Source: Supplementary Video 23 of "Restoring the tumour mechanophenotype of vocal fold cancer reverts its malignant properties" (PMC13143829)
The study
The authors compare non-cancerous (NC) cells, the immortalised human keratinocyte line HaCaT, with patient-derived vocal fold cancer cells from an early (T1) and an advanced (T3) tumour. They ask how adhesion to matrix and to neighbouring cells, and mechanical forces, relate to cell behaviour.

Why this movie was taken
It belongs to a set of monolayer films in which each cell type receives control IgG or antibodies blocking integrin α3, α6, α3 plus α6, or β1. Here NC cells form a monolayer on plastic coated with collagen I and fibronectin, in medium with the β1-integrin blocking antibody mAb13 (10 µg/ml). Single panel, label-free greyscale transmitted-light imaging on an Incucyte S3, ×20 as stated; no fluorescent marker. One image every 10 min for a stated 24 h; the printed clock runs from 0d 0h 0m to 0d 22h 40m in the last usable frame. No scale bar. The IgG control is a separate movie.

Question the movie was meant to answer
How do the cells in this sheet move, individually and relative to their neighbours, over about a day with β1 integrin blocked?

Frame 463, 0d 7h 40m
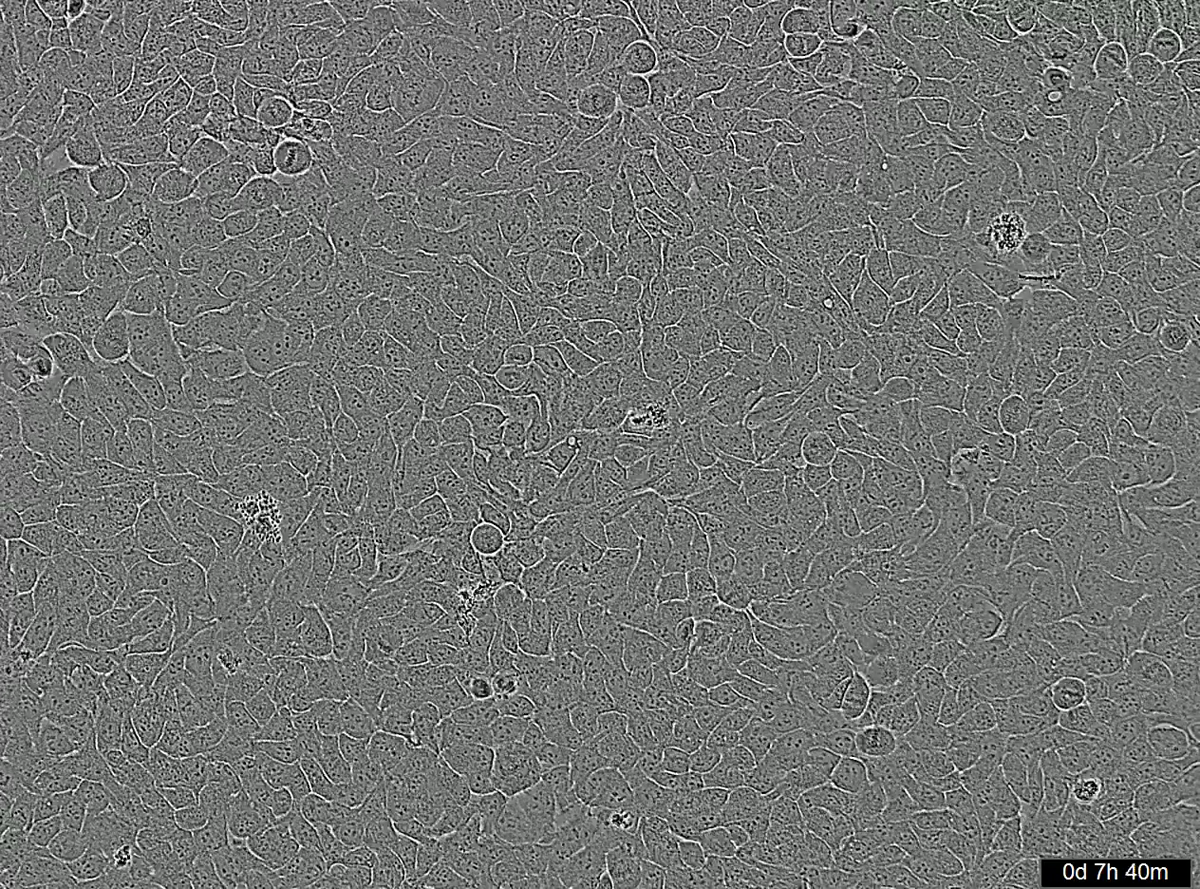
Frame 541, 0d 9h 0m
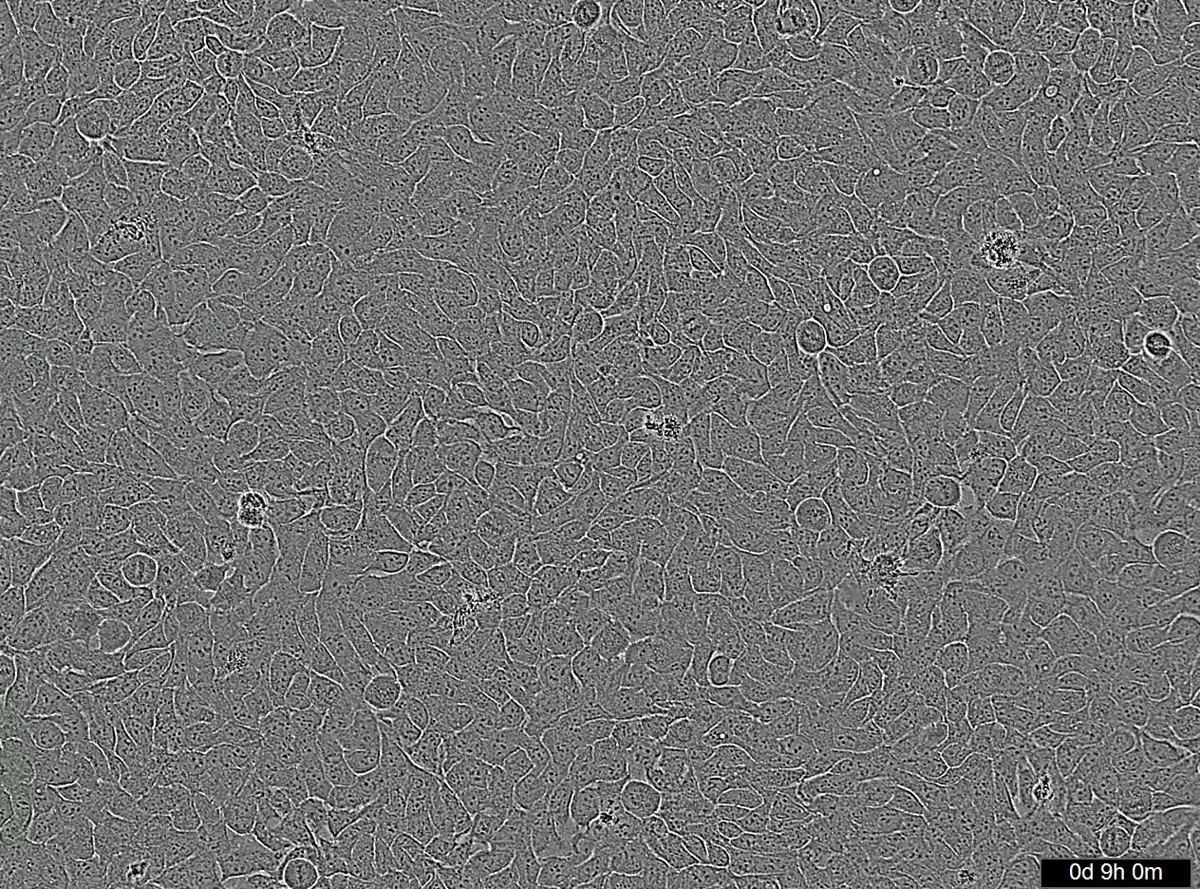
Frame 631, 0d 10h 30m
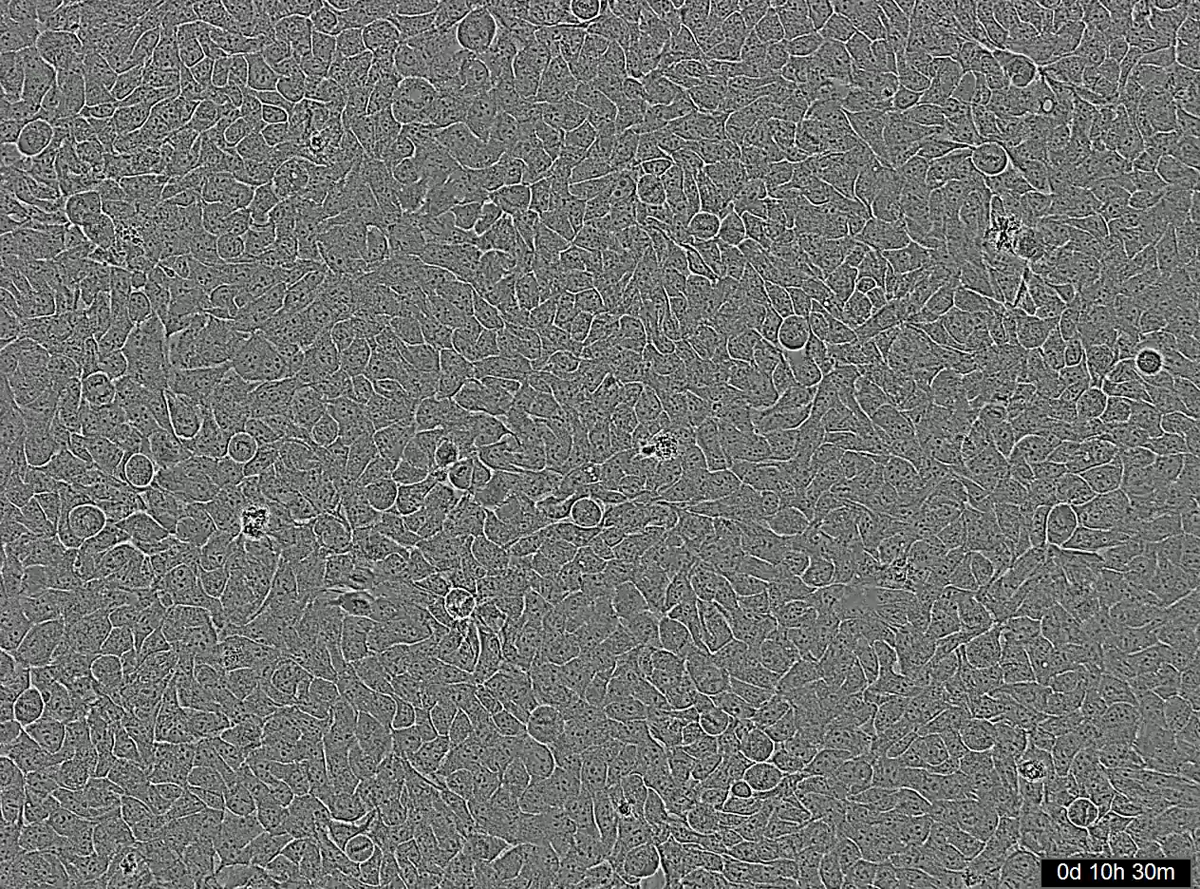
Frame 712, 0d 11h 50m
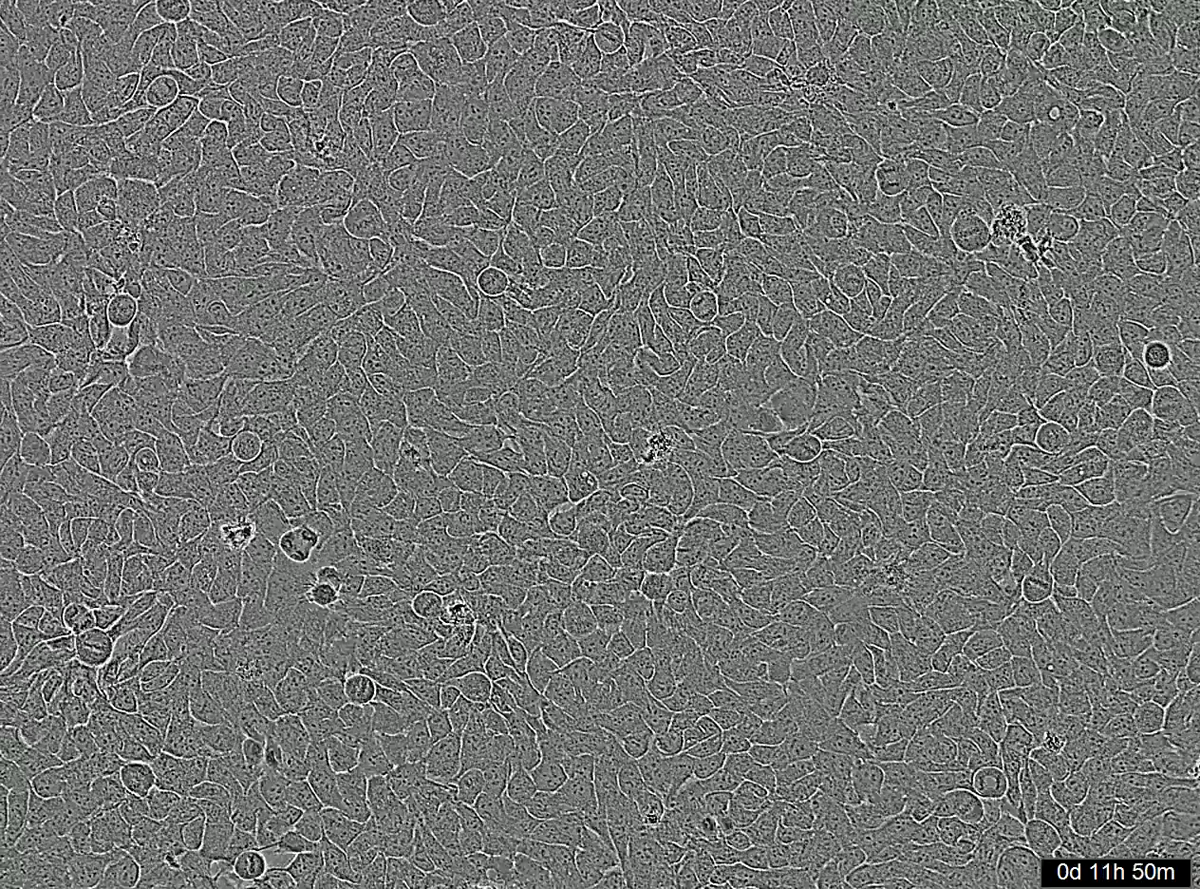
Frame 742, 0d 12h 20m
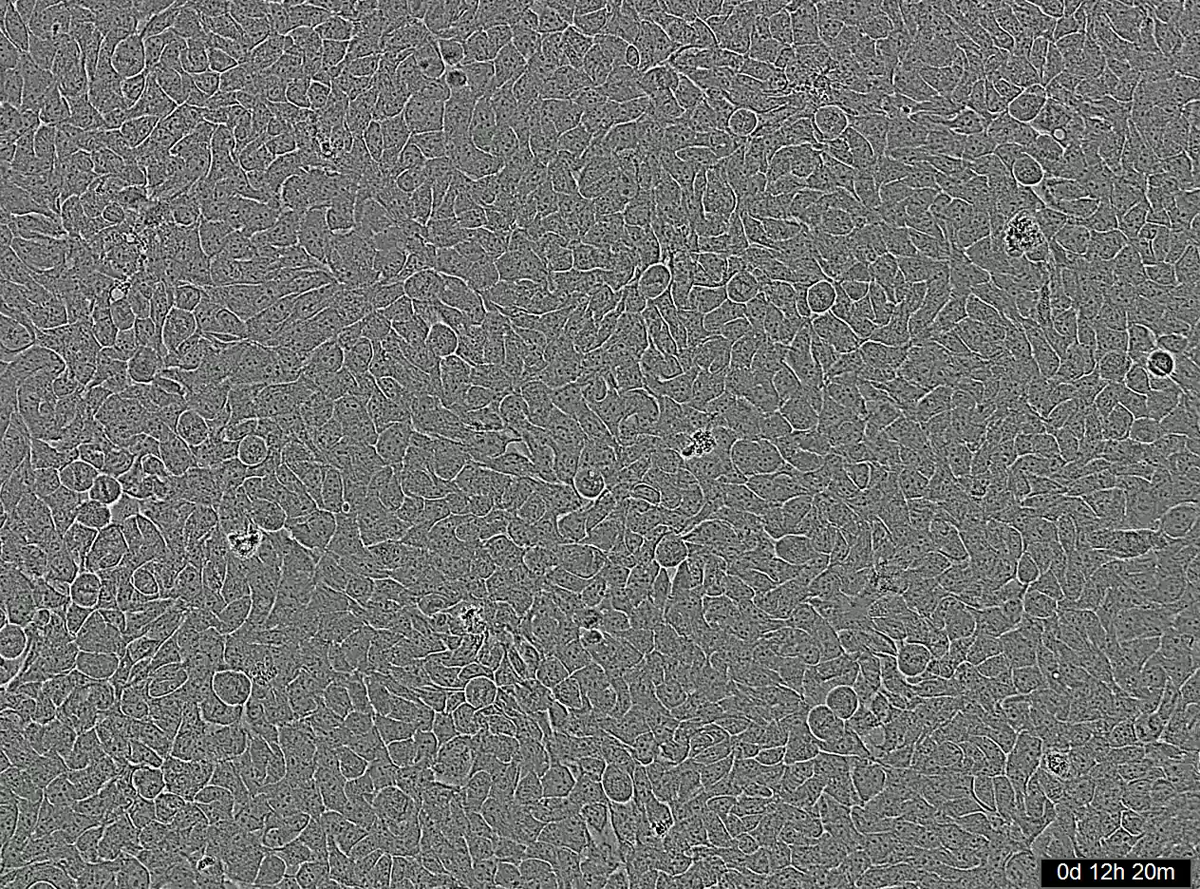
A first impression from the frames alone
Four cells stay round for hours without dividing, then fragment within about 10 min. Seen: one right-edge cell is round from at least 7h 20m and fragments by 14h 30m. Others fragment by 18h 20m (round about two and a half hours), 20h 0m (about two hours) and 20h 40m (more than five hours). Nearby divisions go from rounding to respreading in about an hour. A plate-like bar is visible at times in the first cell. Established knowledge: prolonged mitotic arrest can end in apoptosis. Inference: weakened adhesion may delay mitosis, or cells may be poorly attached and die by anoikis. A fifth cell below centre is still round and undivided at the end.

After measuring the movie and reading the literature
Some round cells stall, then burst, control included
In one film of a skin-type cell sheet treated with an integrin-blocking antibody, four cells stay rounded for about three to seven hours and then break into fragments within ten minutes, but one cell in the single control film does the same with what look like lined-up chromosomes, so the antibody is not required.

What could not be tested comes first: there is no DNA or caspase marker, and one field per condition, so neither mitotic arrest, apoptosis nor an antibody effect can be proven here.

A cell that rounds to divide normally splits within about an hour. In this sheet of HaCaT cells under the β1-blocking antibody mAb13, 4 of 4 cells named by the first reader did not. Each is a smooth, intact round cell in one image and a cluster of fragments in the next, ten minutes later. Repeated video frames were removed first.

The durations need correcting. The right-edge cell is round for about 6-7 h, shows a plate-like bar at some times, and fragments at 14h30. The cell left of centre is round for at least 3h50, perhaps 7 h, not two and a half. The second right-edge cell takes about 2h50 and is not round throughout. The upper-left cell is round for at least 4 h. The 'fifth' cell has been round only about 70 minutes when the movie ends.

The control matters most. In the one IgG movie, one cell at about (654,754) rounds at 14h40, shows a metaphase-like plate in many images over some seven and a half hours, and fragments by 22h30. The antibody is therefore not required. Whether it raises the rate is open, and some counts lean that way: 4 against 1 by eye, 2 of 157 against 1 of 265 ring tracks, and more debris events in β1. Each is weak: the tracks include debris, the detector found 2 of 4 known cells, the debris counts are contaminated, and long ring tracks are not commoner in β1. No case was found in α3, α6 or α3α6; one α3α6 cell stayed round about five hours, then appeared to split and respread.

The best account is sporadic death after stalled mitosis. A plate supports mitosis for cell 1 and the IgG cell. The other three β1 cells show no convincing plate, so interphase rounding or anoikis remains possible for them.

The paper uses these films for velocity, correlation length and jamming; the passages read, Fig. 3 and Extended Data Fig. 4 do not show this behaviour. The nearest paper opened reports that losing integrin adhesion or FAK activity delays early mitosis in fibroblasts, without following fate. Death after trapped mitosis is established. What is left as new is five individual cases. Replicate IgG and mAb13 wells with a chromatin marker, scored blind, would settle the rate.

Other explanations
1) β1 blockade lengthens mitosis and raises mitotic death. For: 4 cells in β1 against 1 found in IgG; detector 2 of 157 against 1 of 265 tracks; integrin or FAK loss delays early mitosis in fibroblasts (PMC9030014). Against: one field each, no replicates, detector finds 2 of 4 known cells, ring-track medians equal (40 min), 90th percentile not longer in β1 (80 min) than IgG (106 min), debris included in both. About 20%.
2) Anoikis or poor attachment of interphase cells. For: cells 2-4 have granular interiors with no plate; cell 3 rounds gradually and partly flattens. Against: the IgG cell does it with a plate; no test of attachment or interphase chromatin. About 30% for at least one of cells 2-4.
3) Already dead or extruded cells perched on the sheet. Fragmented cells can look round for many hours, but the four had smooth intact rims before breaking up. About 10%.
4) Artefact (repeated frames, focus or contrast change, identity swap). Repeated frames were removed; field-wide contrast rises slowly but cannot give a one-step local jump. Identity swap is possible only in the early history of cells 2 and 4. Less than 5% for the main event.

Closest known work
Nearest, opened: PMC9030014. Non-adherent or FAK-inhibited fibroblasts are delayed in early mitosis and remain rounded, and prolonged prometaphase is said to be likely to end in slippage or death. Same: adhesion and slow mitosis. Differs: fibroblasts, loss of adhesion rather than mAb13, and the fate of stalled cells was not followed. Left as new: only five individual HaCaT cases (4 β1, 1 IgG), with no shown antibody effect.
PMC10104879 (opened): β1 integrin strengthens mitotic cell-cell adhesion; AIIB2 blocks HeLa adhesion. Differs: force spectroscopy; the passages read give no mitotic duration or death.
PMC5122423 (abstract only): cells trapped in mitosis by microtubule inhibitors die by apoptosis or slip out. Same fate; differs in being drug-induced.
PMC4696517 (abstract only): mitotic MDCK cells round against or escape confinement; about space rather than integrin.

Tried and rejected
A local-contrast detector for new debris gave 43 events in β1, 28 IgG, 30 α3α6, 31 α6, 25 α3. β1 is highest, which goes against the 'no effect' reading, but inspecting the β1 and IgG events showed many were drifting old debris, edge cells or bright rims, and β1 contrast rises with time (as it does in α6), so I do not use the counts as death rates.
Fresh deaths in IgG mostly go from flat to fragmented without long rounding; this too leans towards an antibody effect, but the β1 sheet also shows such deaths.
The first long-round tracking was dominated by the clock box and debris. After masking most long tracks were still debris, so only cells checked by eye are reported. The detector missed cells 2 and 3, so finding none in α3 or α6 is weak.
Two IgG candidates (about 886,688 at 9h00 and 417,642 at 15h20) do not show long rounding before death.
Some scripts timed out (parts of 25-27) and were rerun for the NC movies.

